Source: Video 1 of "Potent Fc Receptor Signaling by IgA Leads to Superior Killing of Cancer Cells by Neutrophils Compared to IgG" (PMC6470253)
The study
The authors mix human neutrophils with tumour cells and antibodies of two classes, IgA and IgG, against tumour surface proteins (CD20, HER2 or EGFR). They compare tumour cell lysis, neutrophil binding, Fc receptor levels and signalling inside the neutrophils.

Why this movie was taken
It lets the authors watch directly what they otherwise measure in bulk lysis assays. A431 tumour cells made to express human HER2 were grown attached to a slide and labelled with calcein (green, in the cytosol). Unstimulated, unlabelled neutrophils freshly isolated from human blood are seen in the grey transmitted-light image. Anti-HER2 IgA2 (5 µg/ml) is present. TO-PRO-3 (red) is a dye in the medium that labels DNA when it becomes accessible. Single widefield view, 40× objective, 37°C; about 30 s between frames, printed clock from 0 to about 50.5 min. Scale bar 20 µm.

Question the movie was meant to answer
How do neutrophils behave around tumour cells in the presence of this antibody, and does the state of the tumour cells change over time?

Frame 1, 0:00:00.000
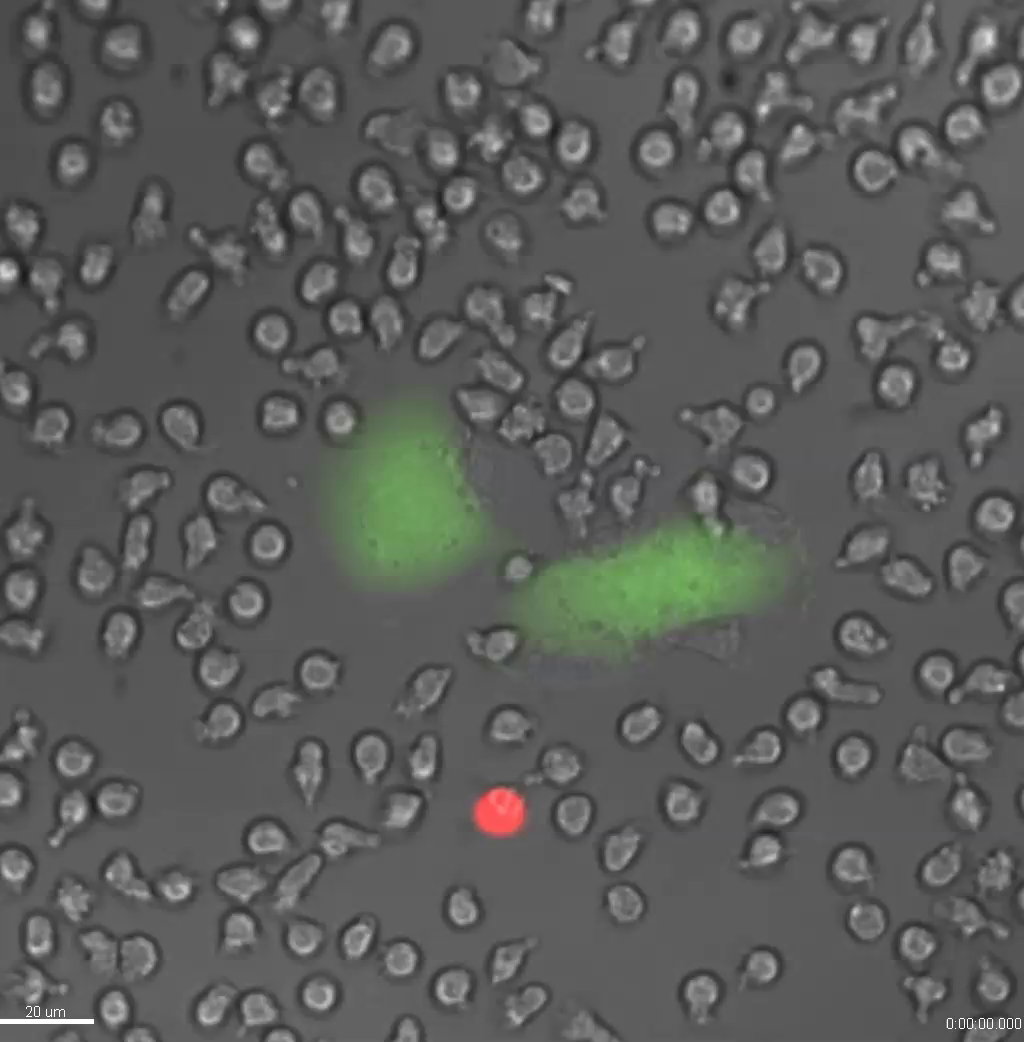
Two spread A431 tumour cells carry HER2 on their surface, and the anti-HER2 IgA2 in the medium should coat them. Human neutrophils bind the Fc part of IgA through FcαRI (CD89), which signals through the ITAM-bearing FcR γ-chain; other work shows that this drives adhesion, spreading and cytotoxicity, and that FcαRI-activated neutrophils can release the attractant LTB4, which recruits more of their kind [PMC6448004]. The experiment asks whether IgA-bridged neutrophils gather on these targets and whether the tumour membranes then fail. Calcein leaking out of the cytosol and TO-PRO-3 reaching the DNA would both report that failure.

At time zero both tumour cells are intact: they retain calcein, exclude TO-PRO-3 and extend thin, flat lamellae over the substrate. The neutrophils, about 7-9 µm across, far outnumber them and lie scattered over the whole field. Many are round, but others are already elongated with ruffled fronts or trailing tails, so they are probably crawling, including far from any target. A few touch the tumour margins, and a loose group sits over and beside the upper lamella between the two cells, perhaps early recruitment or just chance settling. The single TO-PRO-3-positive cell is round and close to neutrophil size, so it is probably a neutrophil that died beforehand, not a killed target.

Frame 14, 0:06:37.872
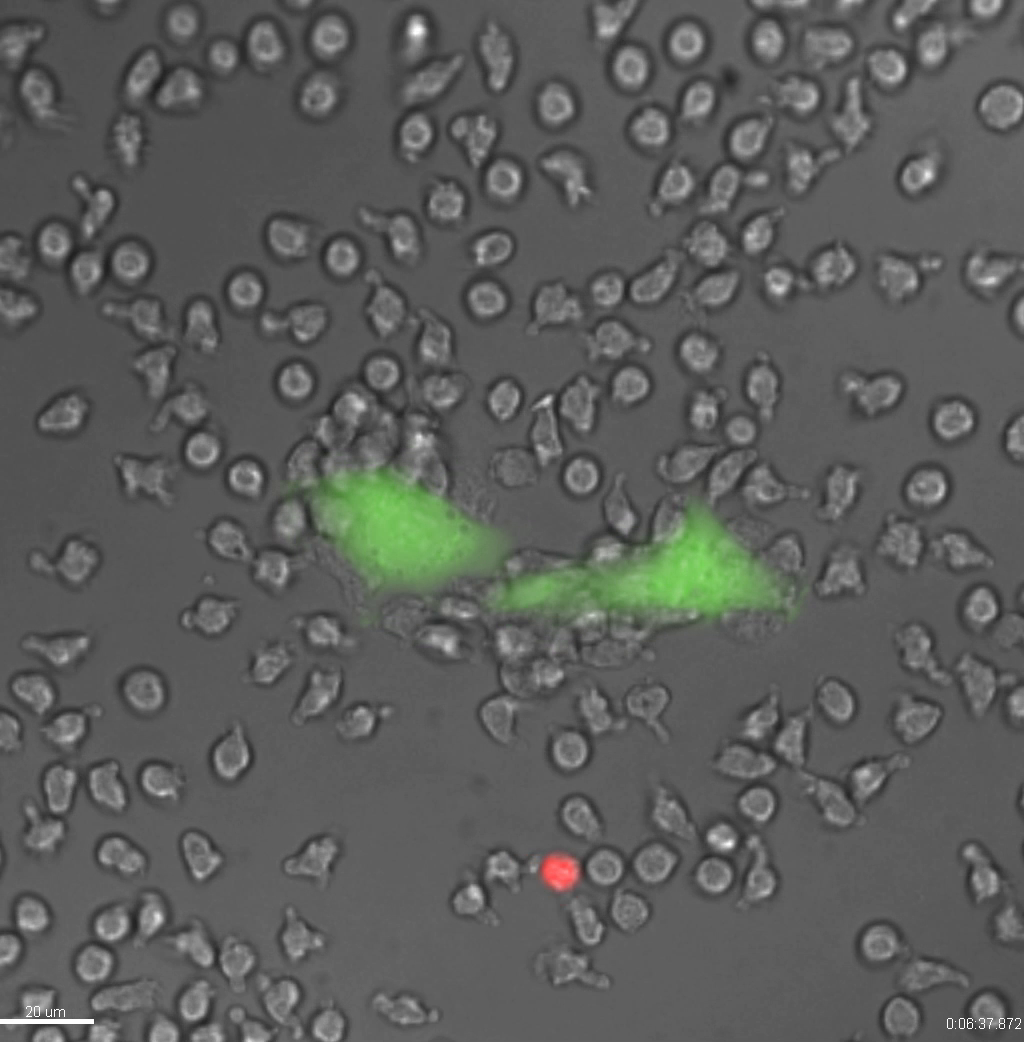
The neutrophils have shifted from scattered crawling to concentrated attack: within about six and a half minutes they pile onto the upper end of one tumour cell and line both long margins of the other. Only a few contacts form in the first two to three minutes; most of the build-up follows, with elongated neutrophils converging from below and packing against the margin. FcαRI engaging IgA-coated HER2 probably holds and flattens the arrivals. The acceleration would fit a relay attractant such as LTB4, but random crawling plus capture could also contribute.

Both tumour cells are pulling in. Their calcein-filled bodies become narrower, more angular and brighter, probably because the cytosol is thicker, though focus may contribute, and thin strands at the edges look like retraction fibres. Neutrophil pulling or the tumour cells' own contraction could cause this. Calcein is retained and no tumour nucleus takes up TO-PRO-3, so adhesion and deformation precede any detectable lysis.

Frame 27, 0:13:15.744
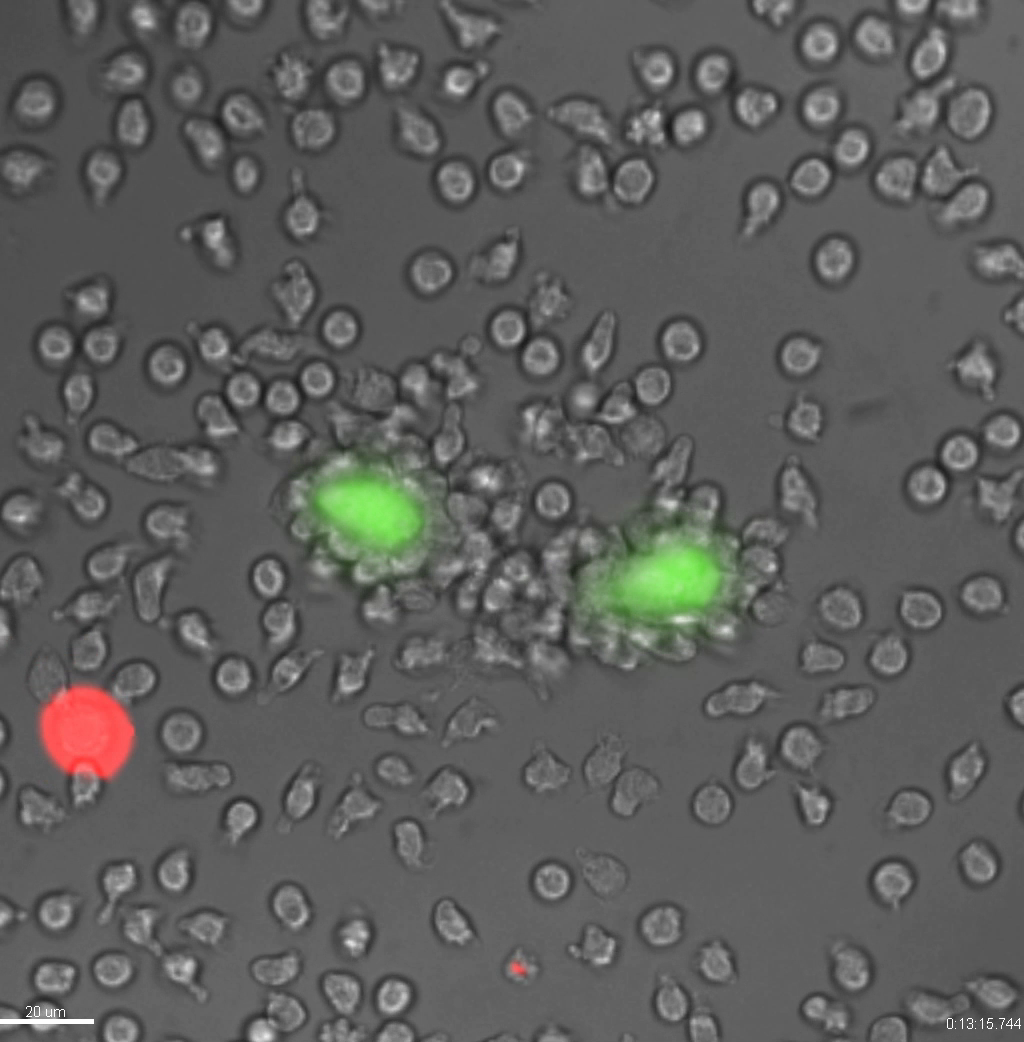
The neutrophils have closed a multilayered ring around both tumour cells and filled the gap where the cells' extensions met. The tumour cells lose their spread shape under this load, one after the other: the first narrows by about 8:40, while its neighbour stays triangular until then and compacts by about 10 minutes, its tail withdrawing last. Substrate adhesions are probably failing while actomyosin contracts or neutrophils pull and wedge under the edges. Both bodies end as compact, bright ovals, and no TO-PRO-3 appears in them, so they are detaching but not lysed. The hazy calcein fringe could include membrane bites taken by neutrophils (trogocytosis), but blur from thicker cells could explain it.

A calcein-negative, TO-PRO-3-filled cell a little over 20 µm wide enters from the side around 11 minutes with a few neutrophils at its edge. Its size suggests a dead tumour cell, but it died out of view, so the cause is unknown. The small dead cell loses its label steadily, as it has since the start, and ends as a TO-PRO-3 speck in a granular, neutrophil-sized remnant. Neutrophils brush against it but none is seen wrapped around it, so loss or breakdown of its own DNA is a better guess than engulfment.

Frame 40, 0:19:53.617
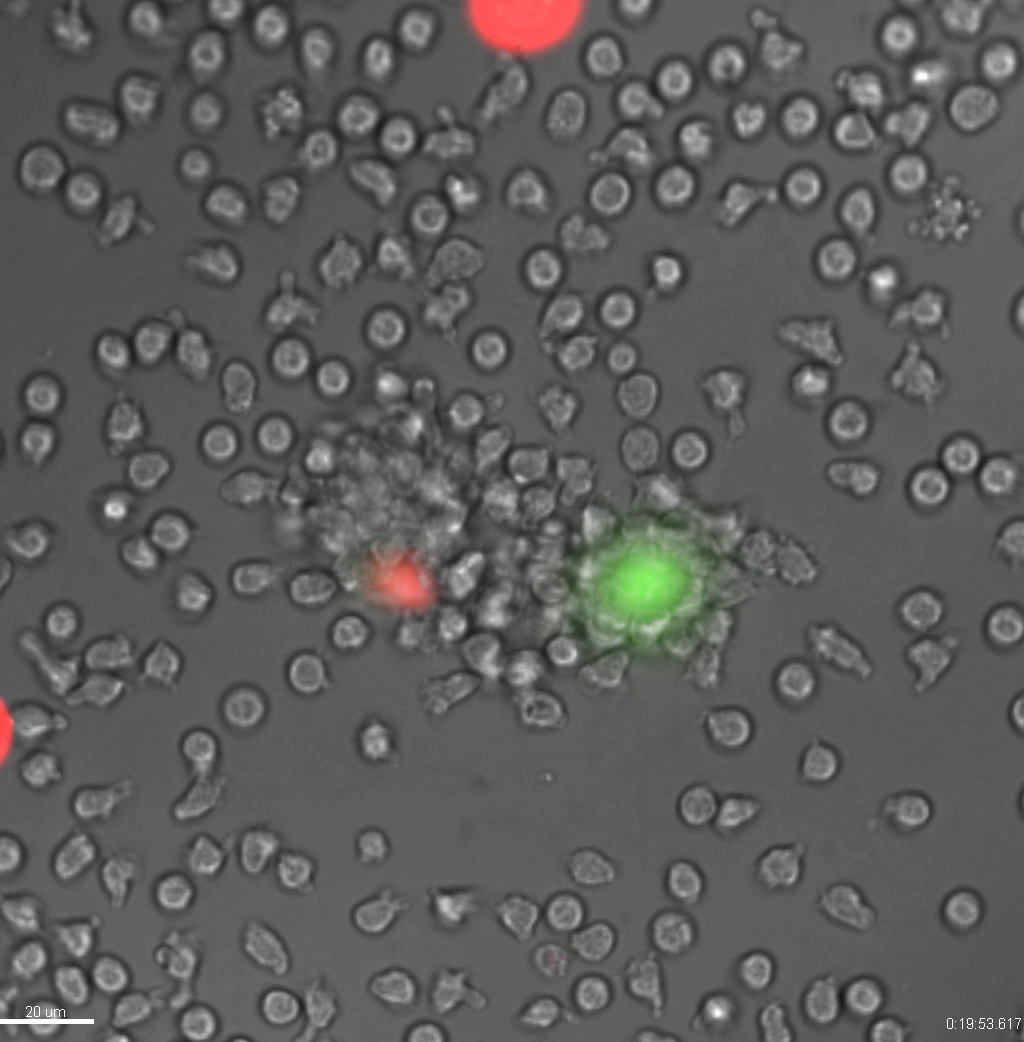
The neutrophil-covered tumour cell beside the larger swarm has now lysed, and its membrane fails abruptly after more than ten minutes of close attack. It rounds up but keeps most of its calcein until about 17:50; roughly a fifth is gone half a minute later, and by 18:52 only about 5% remains. TO-PRO-3 first appears at about 19:23 beside that last calcein, and by 19:54 it labels a nucleus-sized patch about 10 µm across at the swarm's edge. The neighbour's steady calcein rules out general bleaching. Near-total loss within about a minute fits plasma-membrane rupture better than classical apoptosis, which keeps the membrane sealed at first. In other work, neutrophils kill IgG-coated tumour cells by tearing off membrane (trogoptosis) [PMC6363688]; that is plausible here, though the movie does not exclude granule proteins or oxidants.

Between about 16:50 and 19:54 the dying cell also shifts about 14 µm out of the middle of its swarm, probably pushed or squeezed by the crowd. Neutrophils stay massed beside and over the remains. The neighbour, equally encircled, rounds further but excludes TO-PRO-3, so engagement alone does not fix when a target dies. The small dead cell's TO-PRO-3 fades, perhaps as its DNA is degraded.

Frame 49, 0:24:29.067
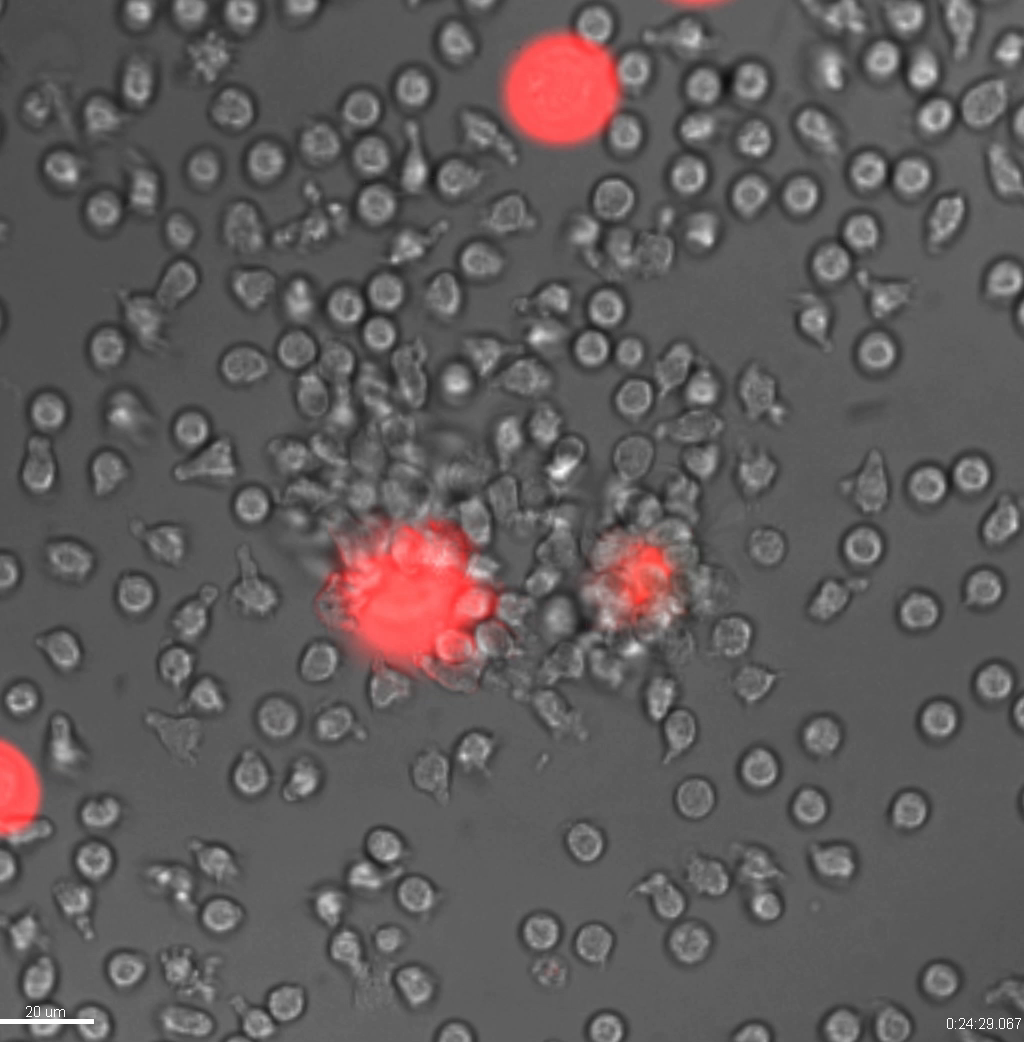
The second tumour cell now lyses too, about three and a half minutes after the first and by the same sequence. It is still bright with calcein at 21:56. Half a minute later about 85% of that calcein has escaped, although a ring of neutrophils still outlines a rounded body. TO-PRO-3 first appears in it at about 23:27, a minute after the leak, and by 24:29 it fills a patch under the neutrophils, with almost no calcein left. The membrane therefore fails quickly, while dye entry and DNA binding build up over one to two minutes. The repeat makes chance death less likely, though without an antibody-free control the movie cannot credit IgA alone. The neutrophils then close in over the remains.

In the first dead cell, TO-PRO-3 brightens and spreads from a nucleus-sized patch to roughly 30 µm, scalloped by neutrophils. Its chromatin is probably swelling and spilling out, with dye still accumulating; neutrophil DNA could contribute, as could blur or exposure from beneath the swarm. A drifting TO-PRO-3-filled cell attracts only a few neutrophils.

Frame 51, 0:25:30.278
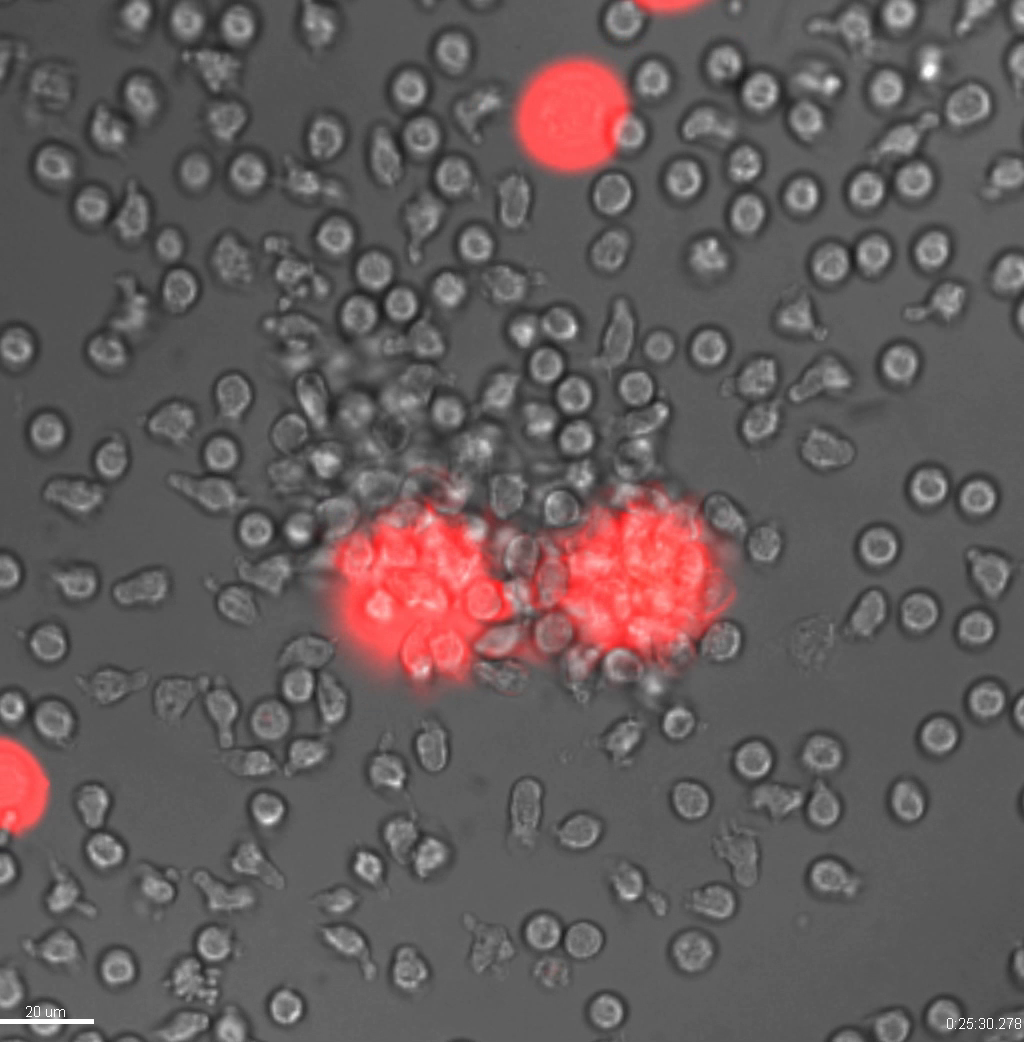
The second lysed tumour cell now releases its DNA outward, repeating what the first did after its membrane failed. TO-PRO-3 grows only modestly over the first half-minute, to a central patch about 19 µm across under the neutrophils, then jumps to a cloud about 35 µm across in the next. Slow dye entry alone fits this abrupt step poorly. More probably the nuclear envelope gave way and chromatin decondensed into the surrounding swarm, perhaps helped by neutrophil proteases that cleave histones. Blur and saturated signal may widen the cloud, but fine labelled strands curve around neutrophils at its edge, so some DNA has probably spread. Neutrophil extracellular traps could contribute; in other work IgA-triggered traps were detected after 4 hours [PMC13605220], though rapid forms exist [PMC4682131].

The first cell's cloud also keeps widening, from about 32 to 37 µm, with more neutrophils outlined against it. Neutrophils still crowd both remains, so target death has not yet dispersed the swarm.

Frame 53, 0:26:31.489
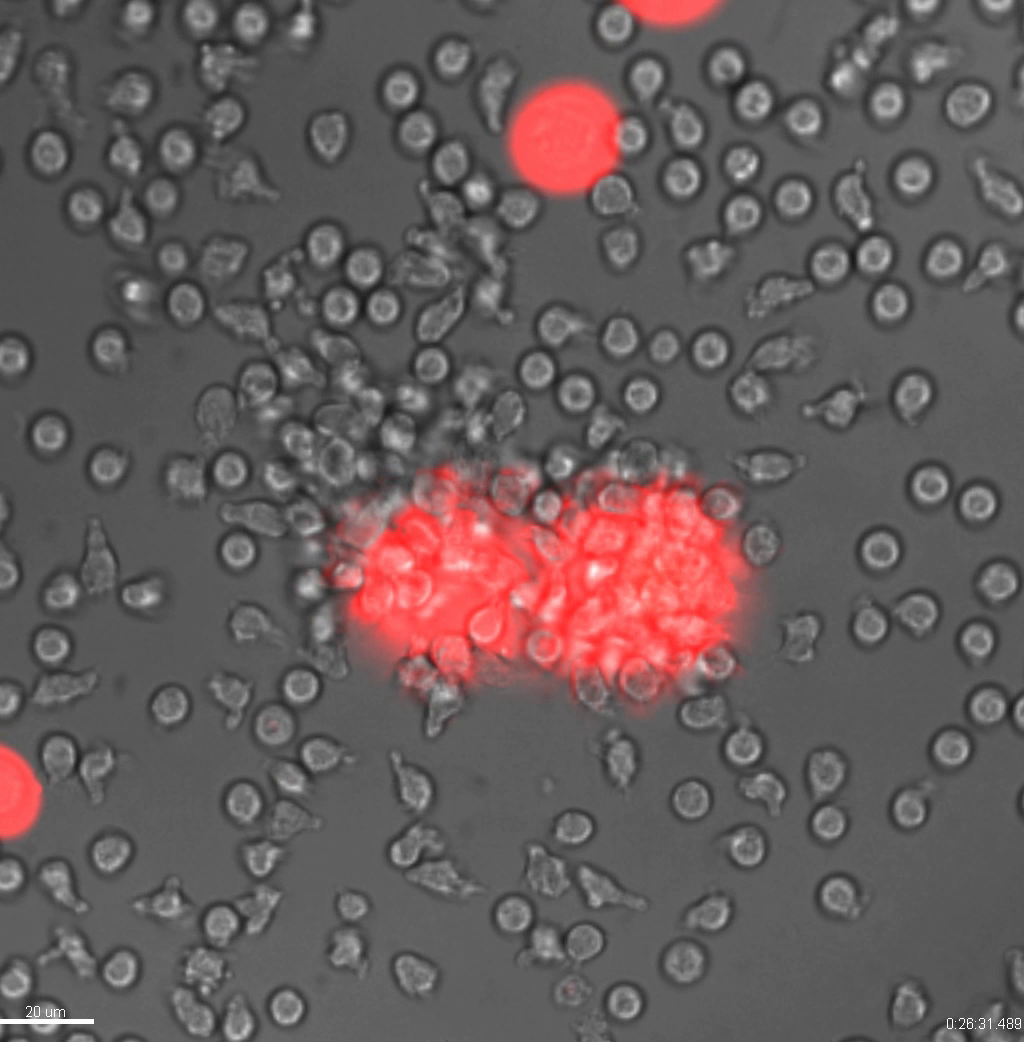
The second tumour cell's DNA keeps spreading and now meets the first cell's, so the two remains form one nearly continuous mass of exposed DNA. TO-PRO-3 over the second cell widens from about 35 to 45 µm, mostly in the first half-minute. It then fills much of the gap between the remains, around the neutrophils wedged there. The first cell's cloud also reaches toward the gap and frays into strands among neutrophils at its upper edge. Decondensing chromatin is probably still swelling, while crawling neutrophils may drag its sticky fibres outward; out-of-focus light makes the join look more complete.

The drifting dead cells keep smooth, sharp TO-PRO-3 outlines with only a few neutrophils attached. Membrane failure alone therefore need not scatter DNA; neutrophil proteases or pulling probably help, although these cells died in unknown circumstances. Many neutrophils remain whole and outlined within the cloud, which favours tumour DNA as its main source without excluding NETs. The swarm persists.

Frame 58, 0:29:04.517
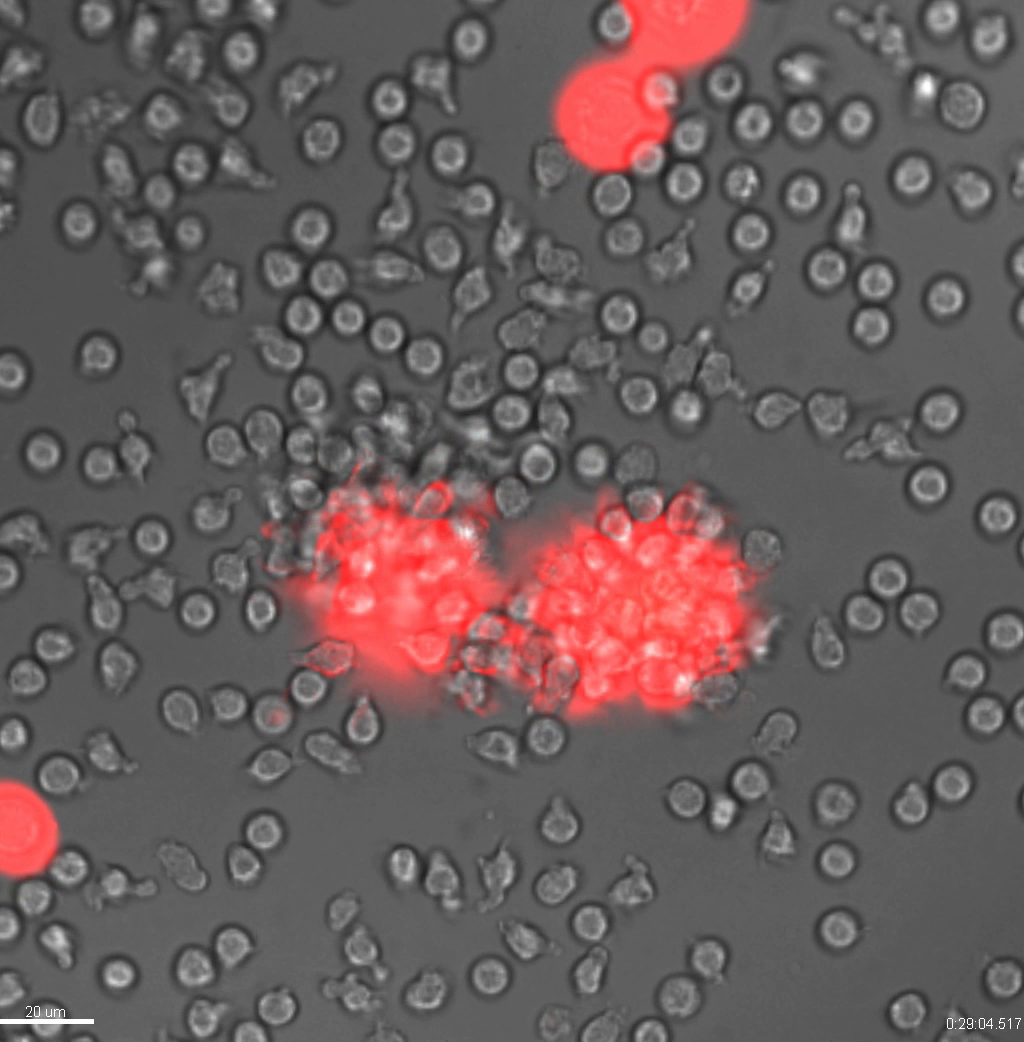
The neutrophils now seem to be pulling the remains about mechanically, and the joined DNA mass proves temporary. The two clouds merge more fully until about 27:30, then part over the next minute and a half. The second cell's remains barely move and widen slightly, to about 50 µm. The first cell's shift about 10 µm toward its adjoining swarm, clearing the upper part of the gap. Neutrophils streaked with TO-PRO-3 still bridge the lower part. Crawling neutrophils stuck to the chromatin probably haul it apart, though elastic recoil of stretched DNA could also contribute; simple swelling would not separate the clouds.

TO-PRO-3 also traces the outlines of several neutrophils at the edges, so they probably carry DNA on their surfaces rather than having died. The swarm beside the first cell looks looser than before, but both remains stay packed with neutrophils. Two drifting dead cells come together yet keep smooth outlines with few neutrophils attached, which again fits neutrophil action as the cause of the fraying.

